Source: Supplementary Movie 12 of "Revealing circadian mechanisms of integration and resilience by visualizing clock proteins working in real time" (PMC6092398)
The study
The authors use high-speed atomic force microscopy (HS-AFM) to film single purified clock proteins of the cyanobacterium Synechococcus elongatus in buffer. KaiC, which forms six-subunit rings and slowly hydrolyses ATP, is imaged alone or with its partner KaiA.

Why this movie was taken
It is part of a set imaging KaiC alone, without KaiA, in different phosphorylation states and at two frame rates. The protein here is KaiC-DE, a mutant mimicking KaiC phosphorylated at both sites (S431 and T432), in 2 mM ATP. "KaiCI" means the N-terminal (CI) face points up towards the probe; in the paper, this orientation is obtained on bare mica. There is no fluorescent label: the image is surface topography from a scanning tip, with brighter colour normally meaning greater height. Single panel, 5 frames per second, with a printed clock running to 20.6 s. A faint scale bar appears to read 3 nm, but this is uncertain.

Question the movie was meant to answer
Does the KaiC hexamer's shape or subunit arrangement change over seconds in the presence of ATP, or not?

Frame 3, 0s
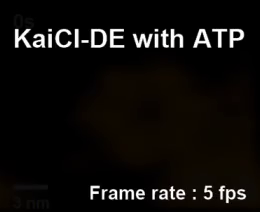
The molecule being filmed is KaiC, the core enzyme of the cyanobacterial clock. Each of its six subunits has an N-terminal CI and a C-terminal CII domain, so the hexamer is two stacked rings around a central channel, with nucleotide bound between neighbouring subunits. In other work, CII adds and removes phosphate at S431 and T432 over a day, KaiA promotes the adding by binding CII's C-terminal tails, and KaiB later docks on CI. Wild-type KaiC alone burns only about 15 ATP per subunit per day over both rings (PMC5371392), or one per hexamer every 16 minutes. In KaiC-EE, another mimic of the doubly phosphorylated state, CI is put at only about 2 per subunit per day (PMC11957059); if DE is similar, its CI ring fires about once in two hours. A 20 s movie will therefore probably miss even a single hydrolysis event, and reports mainly on how stable the nucleotide-bound ring is.

The DE mutations hold KaiC in an imitation of its doubly phosphorylated state, and neither partner is present. The test is whether the CI ring, facing the probe, flexes, loses symmetry or sheds subunits by itself.

At the start KaiC already appears assembled: a faint closed ring surrounds a lower centre, probably the mouth of the channel, and raised material beside it is probably a neighbouring hexamer. The picture is still fading in beneath the title, so individual subunits cannot be judged, and one frame says nothing about motion.

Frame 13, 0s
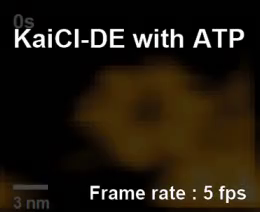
KaiC has had no time to do anything: the clock still reads 0 s, so the brightening is the video fading in on the same moment, not the protein rising or swelling.

The clearer view does support the earlier identification. The CI ring is closed around its lower centre, and by the printed bar, which now reads 3 nm, it spans roughly 10–11 nm, close to the known 10 nm width of a KaiC hexamer once some broadening by the tip is allowed for. Its angular, lobed outline probably reflects individual CI domains, though six cannot yet be counted. On one side the ring meets other raised protein, probably adjoining KaiC; such packing could help hold the hexamer in place, so later stillness may partly reflect crowding and attachment to the mica as well as intrinsic stability.

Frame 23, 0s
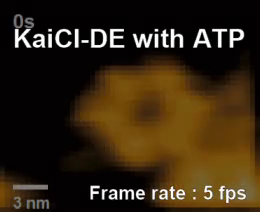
KaiC still has had no time to act: the clock remains at 0 s, and the ring and its neighbours brighten together as the video fades in, so no domain has risen or shifted.

What the clearer view gives is a baseline. The CI domains form an unbroken ring with no missing sector, as expected if ATP is holding the subunit interfaces together. The ring encloses a dip about 2 nm wide, consistent with the channel mouth, though the tip is probably too blunt to show its true width or depth. The ring looks slightly longer toward the free side, roughly 11–12 nm against 10 nm across, and its lobes are uneven. That could be real asymmetry among CI domains, but tip shape, scan distortion or the abutting protein could produce it too. Only if this asymmetry changes or moves around the ring once the clock runs would it suggest subunit rearrangement.

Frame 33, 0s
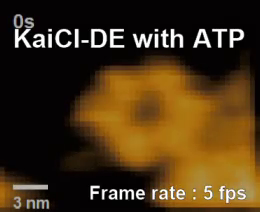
KaiC is still at 0 s: ring, neighbours, clock and scale bar brighten together as the fade-in continues, so nothing here reports ATP turnover or domain movement.

The stronger contrast does help with the architecture. Around the channel mouth, the CI ring now shows about five bulges, and a sixth may be hidden where the ring merges with the adjoining protein. That is compatible with one CI domain per bulge in a hexamer, but the boundaries are too soft for a firm count. The bulge on the free side projects furthest, so the asymmetry noted earlier is still present, as it must be in the same image.

The dip in the ring stays higher than the bare mica outside. The tip therefore probably stops partway into the narrow channel, held off by the surrounding domains, so the apparent floor need not be a real plug of protein.

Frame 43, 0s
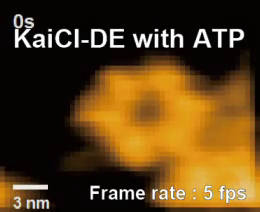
KaiC is still at 0 s, and the ring, channel mouth and neighbouring protein keep the same outlines as they brighten together with the printed labels. Nothing here is a response to ATP, and the unchanged lobes are not yet evidence of a stable hexamer, because this is the same moment shown again.

The nearly full contrast adds something about the surroundings. Part of the adjoining protein appears taller than the CI ring, and between the two lies a shallower patch, still well above the mica. The neighbour may be another KaiC hexamer that is tilted or sitting differently on the surface, with the patch being either the seam between the molecules or part of its own surface; it is cut off by the image edge, so I cannot say which. The free side of the CI ring, away from this contact, will therefore be the better place to look for intrinsic domain movement.

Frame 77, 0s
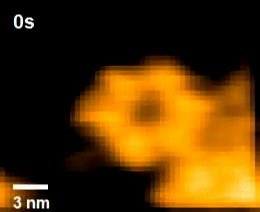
KaiC still has had no time to act: the clock reads 0 s, and the ring keeps its outline as the title clears. The channel mouth looks darker and the rim brighter only because the video's contrast steps up, so the pore has not opened.

I can refine my earlier count of about five CI bulges. Six positions can now be tentatively placed around the channel, with the one nearest the taller neighbour still blurred into its surroundings. That fits a complete hexamer with no subunit missing, though the boundaries remain soft.

CII lies underneath, out of the probe's reach, so the DE mutations can show up here only through their effect on CI. In other work, phosphorylation at S431 is linked to a stiffer CII ring and closer stacking against CI. If this mimic does the same, CI should probably be well braced from below once the clock runs.

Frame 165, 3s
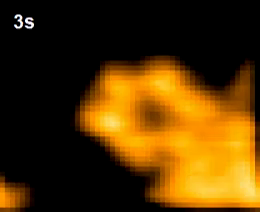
KaiC keeps its ring through the first 3 s of running time: the CI domains stay joined around the channel mouth, and no subunit leaves. Domain positions were clearest near 1 s, when separate peaks supported the tentative count of six.

The peaks do change in relative height. The upper neighbour-facing one and those on the lower rim stood out near 1 s, and the free-side one stands out now, with no steady progression around the ring. Even at the wild-type rate of one ATP per hexamer every 16 minutes, the chance of a hydrolysis event in 3 s is roughly 0.3%, so turnover is a poor explanation. Thermal jostling of domains or varying tip contact is more likely; my earlier criterion, that moving asymmetry would suggest rearrangement, was too generous. Most of the ring reads low near 2 s while the neighbour's tallest part does not, and the upper free-side domain dips furthest before recovering. Because each picture is stretched to its own tallest point, the shared dimming need not mean that CI sank; only the change between domains is informative.

The shallow patch beside the ring filled in by 0.6 s and then varied, so it is not a fixed seam; that neighbour is probably held more loosely than the ring.

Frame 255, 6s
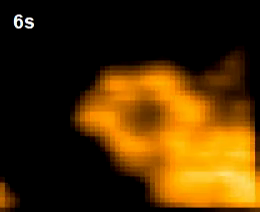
KaiC-DE remains an assembled hexamer, and its subunit count is now firmer: near 4 s six CI peaks can be placed around the channel, including the one blurred into the neighbour earlier. Those positions persist where they can be resolved, while their relative heights vary. The clearest case is at 5.2 s, when both upper domains sink while the free-side and lower neighbour-facing ones stay up, and by 5.4 s the rim is even again. This looks like small local motion or changing tip contact around a fixed arrangement, probably held by nucleotide at the subunit interfaces, rather than exchange or rotation of subunits.

The channel mouth looks shallow at 3.4 and 4 s, deeper afterwards and wider at 6 s, but the rim height shifts too and the mouth was narrower at 5.4 s, so this is not evidence of a gate opening. The free side likewise alternates between rounded and pointed without a lasting distortion.

The adjoining protein changes more than the ring. Its part beside the upper CI domains is low at 6 s, but was lower still near 2.6 s and had recovered in between, so it probably wavers in place rather than detaching.

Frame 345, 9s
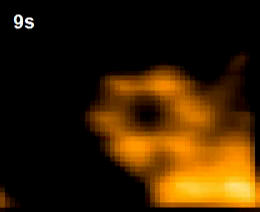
KaiC-DE keeps its six-domain arrangement through 9 s, and the weakest position in my earlier count is now better supported. From about 7 s a dip repeatedly shows between the lower CI domains and the tall neighbour, so the domain facing that neighbour can be seen as part of the ring. At 7.4 s six peaks sit around the channel with no gap; at 9 s the same positions can be traced, though the free-side one barely stands out.

The free-side domain is tall at 6.4 s, low at 7 s, restored by 7.4 s, tallest in the ring at 7.8 s and low again at 9 s. Such rapid, reversible swings fit thermal flexing or uneven tip contact within a ring probably held by its subunit interfaces, not a lasting switch. The channel mouth is darkest at 9 s, but the whole ring also reads lower and narrower against the neighbour's tall part, so the mouth need not have opened.

The upper neighbouring protein partly recovers at 6.4 and 8 s, so its low reading at 6 s was not detachment. It nearly vanishes at 7.6 s and is low again at 9 s, so it still varies more than the ring.

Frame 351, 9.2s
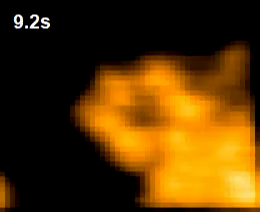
KaiC-DE keeps the same six-domain ring across this 0.2 s step, and the low free-side domain seen at 9 s has already risen again. Such a quick recovery fits thermal flexing or uneven tip contact and argues against a lasting switch in CI. ATP hydrolysis is very unlikely to be the cause: even the wild-type rate gives only about a 0.02% chance of a turnover in this interval. The domain positions keep the same order, while ring and neighbour shift together by under 1 nm, so that movement is probably drift rather than subunits rearranging.

The channel mouth has become much shallower, rising from the lowest level shown, and the low parts of the rim have risen more than the tall ones. Each picture is stretched to its own height range, and lowering that range's floor would lift low regions most, so neither a narrowing of the channel nor a change in tip reach is needed to explain it.

The adjoining protein flattens, its middle rising as one tall part falls, and the dip separating it from the lower CI domains largely fills. Unlike the overall brightening, those opposite changes cannot come from display range alone, so it remains the less steady partner.

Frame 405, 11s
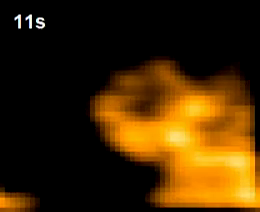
KaiC-DE still holds one closed CI ring, but it ends the interval looking tilted. At 11 s the two domains facing the neighbour stand high, while those on the free and upper sides are low and narrow the outline. No domain has left: six positions can still be placed, and even the lowest stretch of rim stays above the mica.

The tilt has come and gone. The neighbour-facing domains dominate at 9.4–9.6, 10.2 and 11 s; the free side is pointed at 9.8 and 10.4 s, and the ring is most even at 9.8 s, whereas at 10.6 s the upper pair is still low. That back-and-forth within fractions of a second suggests slight rocking or flexing of an intact ring on the mica, or varying tip tracking, rather than an ATP-driven step.

The channel mouth, shallow at 10.4 s, is deep and compact by 10.6 s, so its shallowness at 9.2 s was no lasting narrowing. The neighbour's dip likewise reopens at 9.4, 10.2 and 11 s, and most deeply at 10.2 s, keeping it the less steady partner.

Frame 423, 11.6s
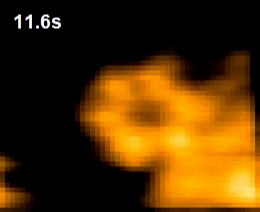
KaiC-DE comes out of its tilt as an intact hexamer. The upper CI domains sink slightly further at 11.2 s, begin to recover at 11.4 s and nearly match the free side by 11.6 s, when a shallow notch separates the two upper domains and the lower pair stands tallest. Five peaks and a shoulder then mark the usual six positions. The upper free-side domain climbs from far below its free-side neighbour to level with it, which no uniform height shift or change of display range can explain. Slight rocking or flexing of the ring on mica probably can, though uneven tip tracking remains possible. The return to the same order means no subunit was lost, and the tilt was not a stable new CI state.

The free side sharpens to a point at 11.2–11.4 s, then rounds off again, as it has before. The channel mouth ends shallower, but the rim is higher too, so this is poor evidence for closure.

The neighbour's dip spreads at 11.2 s and largely fills by 11.4 s, so that protein is still changing alongside the ring.

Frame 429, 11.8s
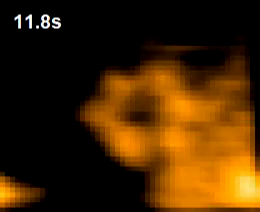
KaiC-DE keeps its closed six-domain CI ring across this 0.2 s step. The domains now stand out more separately, with five clear peaks around the channel and the free-side domain reduced to a low, pointed shoulder in its usual place. The order is unchanged and no gap opens, so this looks like another brief flexing of that domain or altered tip contact, not loss or exchange of a subunit.

The channel mouth reads much deeper, and its low area extends toward the notch between the two upper domains. The free-side and upper rim and much of the neighbour read lower too, while the neighbour's tallest part, which sets the top of the displayed range, does not. A rise in that range's floor would lower the mouth and the lower rim together, so the change in the mouth is not evidence of a gate opening or of the tip reaching further.

Thin, low material appears between the neighbour's upper part and the ring. It is a narrow line along the scan, so a scan-line artefact is more likely than loosely held protein.

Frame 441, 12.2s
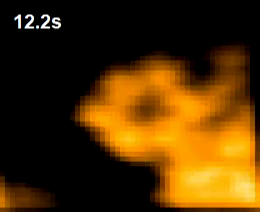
KaiC-DE stays a closed hexamer while its CI domains recover height in sequence. The free-side and lower domains rise sharply at 12 s; the two upper ones follow at 12.2 s, as the lower pair eases back. All six domains still fall in the same order, so the low free-side shoulder at 11.8 s was another brief excursion, not damage to that subunit. The sequence could be slight rocking of an intact ring, but the tip scans line by line, so a height shift partway through one scan could also raise one half first. It is therefore not evidence of a wave passing around CI.

The channel mouth shrinks again at 12 s and becomes shallower by 12.2 s, confirming that the deep reading did not last.

The neighbour rises broadly in its lower part, while separate protein at the far corner sinks, so a uniform offset cannot explain everything. The thin material above the ring is gone by 12 s, favouring a scan-line artefact or fleeting contact over stably bound protein.

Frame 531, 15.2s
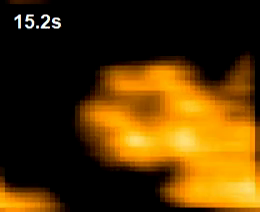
KaiC-DE stays a closed hexamer while the highest side of its CI ring switches back and forth. The six domain positions show best around 14.6–15 s, when the rim is fairly even; at 12.6 s five peaks stand out and the upper free-side domain is the weak one. The lower domains dominate at 12.8–13.2 s, an upper one at 13.4–14.2 s, and the lower pair again at 15.2 s. A high side that reverses within about a second and leaves the order intact suggests slight rocking on the mica or flexing at intact subunit interfaces, although uneven tip tracking could contribute.

The channel mouth leans toward whichever rim is low: the upper free side at 13.2 and 15.2 s, the lower side at 14.2 s. Its shape therefore probably follows rim height rather than a gate.

Low material reappears beyond the upper domains at 12.6 and, more broadly, at 13.6 s, then goes. This makes loosely held or passing protein more plausible, though tip drag remains possible. The neighbour's dip opens at 13.2 s and has filled by 13.6 s.

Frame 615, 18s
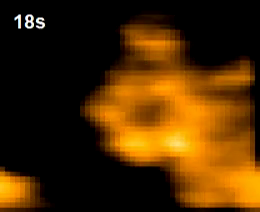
KaiC-DE keeps its closed CI ring while other protein touches its outer edge. Nothing lies beyond the upper CI domains at 17 s; at 17.2 s a bent, low protrusion reaches outward from them, fades at 17.4–17.6 s, returns at 17.8 s as the largest and tallest lobe, merged with the ring, and at 18 s is a lobe 4–5 nm across, about one domain in size, separated by a shallow groove. All six positions around the channel can still be placed at 17.8 and 18 s, so the lobe is probably not a subunit leaving this hexamer. A loose KaiC fragment or oligomer, or the edge of another molecule, is more likely, but its on-off appearance means a swept or dragged particle is not excluded. At 17.8 s a thin line along the scan also joins the lower rim to protein at the far corner, a sign that the tip was dragging something in the same image.

The ring has also acquired a steadier lean. The lower pair stands above the upper pair in every image since 15.2 s, usually clearly, and from 17 s its high side rises above the neighbour's tallest part, which was the highest thing in view for most of the movie. Slight tilting of the hexamer, a lower-lying neighbour or a changed tip could each do this. The free-side domain's rise at 16.6 s has reversed by 18 s.

The neighbour's middle loses height by 18 s, while its upper arm thickens.

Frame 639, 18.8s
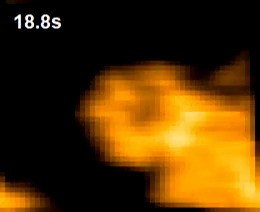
KaiC-DE is left as a closed hexamer when the extra lobe beyond its upper CI domains disappears. The lobe is gone by 18.2 s, within a single 0.2 s step, and the ring shows no gap, which strengthens the view that it was not a departing subunit. It was probably weakly held protein that diffused off or was pushed away by the tip, though a brief tip-drag artefact remains possible.

The ring keeps leaning. The lower neighbour-facing domain is its tallest in every image from 18.2 to 18.8 s and stands above the whole neighbour; only its companions change, the upper neighbour-facing domain at 18.2 and 18.8 s and the lower one at 18.4 s. The channel mouth stretches toward the low upper domains from 18.4 s and ends shallower. A maintained tilt with small rocking or flexing on top, or a changed tip, fits better than free switching from side to side.

The neighbour's upper arm falls to a faint wedge by 18.4 s, while its low middle fills abruptly at 18.8 s. It remains far less steady than the hexamer.

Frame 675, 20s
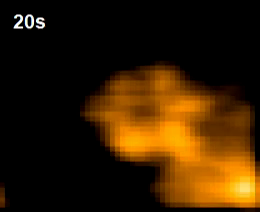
KaiC-DE holds its CI ring closed through 20 s. At 19 s five domain positions can be picked out in the usual order, with an upper one merged into the broad high side; the lower pair is tallest there. The lower neighbour-facing domain then stays highest while the upper free side sinks, apart from a recovery at 19.4 s, so the lean persists with small changes on top. Slight tilting, flexing or a changed tip could each contribute. The channel mouth is compact at 19.6 s, broad at 19.8 s and shallow at 20 s, so it settles into no open or closed state.

A faint bump returns beyond the upper domains at 19.4 s only. Its recurrence there makes my earlier "diffused off" less certain: protein may be weakly tethered nearby, or the tip may misread that edge.

By 20 s the neighbour's middle is hollow while its far corner again becomes the tallest point, beyond the general dimming. The ring's contact side remains intact, so its integrity does not seem to depend on a steady neighbour. Even at the wild-type rate, 20 s gives only about a 2% chance of one ATP hydrolysis by the hexamer, and in CI at the rate reported for KaiC-EE, a similar mimic, only about 0.3% (PMC11957059).

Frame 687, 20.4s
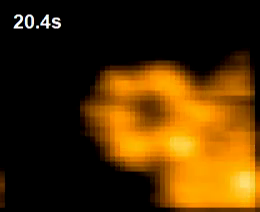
KaiC-DE partly levels out from its tilt, again without rearranging. At 20.2 s the two neighbour-facing domains rise sharply while the upper free side stays low; by 20.4 s the two upper domains have risen and the upper neighbour-facing one has eased, so six positions surround the channel. Five of them are at similar heights, while the lower neighbour-facing domain still stands clearly tallest, so the lean is reduced rather than gone. Rocking on the mica or flexing at intact subunit interfaces fits best, though uneven tip tracking could contribute.

The channel mouth deepens at 20.2 s even as the neighbour-facing rim rises, so my suggestion that its shape follows rim height is incomplete; how far the tip reaches between domains, or the display range of each image, probably matters too. It is broader but less deep by 20.4 s, with no sign of a gate.

The neighbour's hollow largely fills and its upper arm returns as a wedge, so that emptiness was not lost protein. CI so far shows fluctuating heights around a stable six-subunit order, though CII remains unseen.

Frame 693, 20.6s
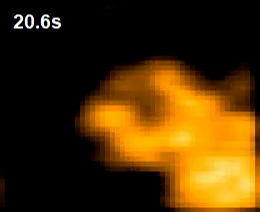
KaiC-DE loses its brief evenness as two adjacent CI domains move in opposite directions: the upper free-side domain sinks almost to the level of the channel mouth, while the free-side shoulder next to it rises into a clear peak. Rocking of a rigid ring would not easily lift one and drop the other, so local flexing or uneven tip tracking is more likely. The ring now looks C-shaped, but the low sector stays well above the mica, so a domain is probably still there. Earlier dips here reversed; this one cannot be followed, because the clock ends.

The neighbour's lower part rises while its upper arm fades to a faint wedge. The arm and the sunken domain lie in the same part of the scan, so a partial height shift may contribute.

Over 20.6 s, CI shows quick, mostly reversible height changes, on top of a lean toward its lower neighbour-facing side that has lasted since about 15 s, but no demonstrated subunit loss or exchange. With ATP turnover so rare and CII hidden, this shows short-term stability of the subunit order, not the clock's slower steps.

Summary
KaiC, the cyanobacterial clock enzyme, is a double-ringed hexamer with nucleotide bound between its subunits. Here the CI ring faces the probe, CII is hidden, and the DE mutations mimic double phosphorylation. From 0 to 20.6 s CI remains one assembly around its channel mouth, touching a less steady protein that is probably another KaiC. Six domain positions are clearest near 4, 7.4, 15, 16.8 and 20.4 s, always at the same places around the ring.

Heights within the ring do fluctuate, mildly until about 9 s and more strongly afterwards. The neighbour-facing side dominates at 11 s and an upper domain at 14.2 s. From 15.2 s the lower pair stands above the upper pair in every image, and from 17 to 19.8 s the ring's high side overtops the neighbour, which had been taller for most of the movie. At 20.6 s one upper domain is low while the next is raised. The channel mouth deepens and shallows without settling. A lobe beside the ring appears at 17.2 s, is largest at 17.8 s and is gone by 18.2 s. Thermal flexing, tilting on mica or tip effects probably explain these changes. One ATP hydrolysis by the whole hexamer had about a 2% chance at the wild-type rate, and in CI about 0.3% at the rate reported for KaiC-EE, a similar mimic (PMC11957059).

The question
Partly answered. The subunit arrangement does not visibly change: the same six positions recur from 0 s to 20.4 s, with no demonstrated loss, exchange or lasting gap. Ring shape does fluctuate, and most individual swings reverse within about a second. One change lasts: the lean toward the lower neighbour-facing side after about 15 s. It could be a tilted hexamer, a lower neighbour or a changed tip, so it is not evidence of a new CI state. The C-shaped outline at 20.6 s cannot be followed further.

The flicker is not special to DE or to contact: in the same set, an isolated KaiC-AA hexamer, which mimics the unphosphorylated state, shows relative domain heights varying about as much at 5 frames per second. This movie is stretched to each image's tallest point, so only relative heights can be compared. It cannot separate small protein motions from tip effects, exclude exchange between identical-looking subunits, or show CII. Without an ATP-free comparison, it also cannot show that ATP causes the stability.

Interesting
1. The lower neighbour-facing domain is the ring's tallest in nearly every image after 15 s, while the upper free side often sinks. The hexamer may have settled into a tilt, or contact may brace one side. Confidence is low to moderate that this is protein rather than tip. Compare isolated and touching hexamers on a fixed height scale, and rotate the scan direction.

2. Adjacent free-side domains move oppositely at 20.6 s. CI domains might flex individually, which might matter for KaiB docking. In other work, phosphorylation at S431 favours ADP in CI (PMC11957059), so the interfaces of this mimic may hold mixed ATP and ADP rather than ATP alone. Confidence is low, because it is one final frame and a mid-scan height shift could contribute. Film faster, measure height correlations between domains across many rings, and compare slowly hydrolysed ATP analogues.

3. A domain-sized lobe comes and goes beyond the upper domains at 17.2–18 s, and a fainter bump returns at 19.4 s. Similar lobes recur beside the ring in the slower DE movie of the same set, so this is unlikely to be a single accident. It might be a loosely tethered KaiC fragment or oligomer; in other work CI hexamers exchange by splitting into two oligomers after hydrolysis (PMC11957059), but no split is seen here. Confidence is low, since a streak along the scan at 17.8 s shows dragging in the same image. Compare forward and backward scans, vary tip force, and measure exchange by mixing differently labelled hexamers in a FRET assay.

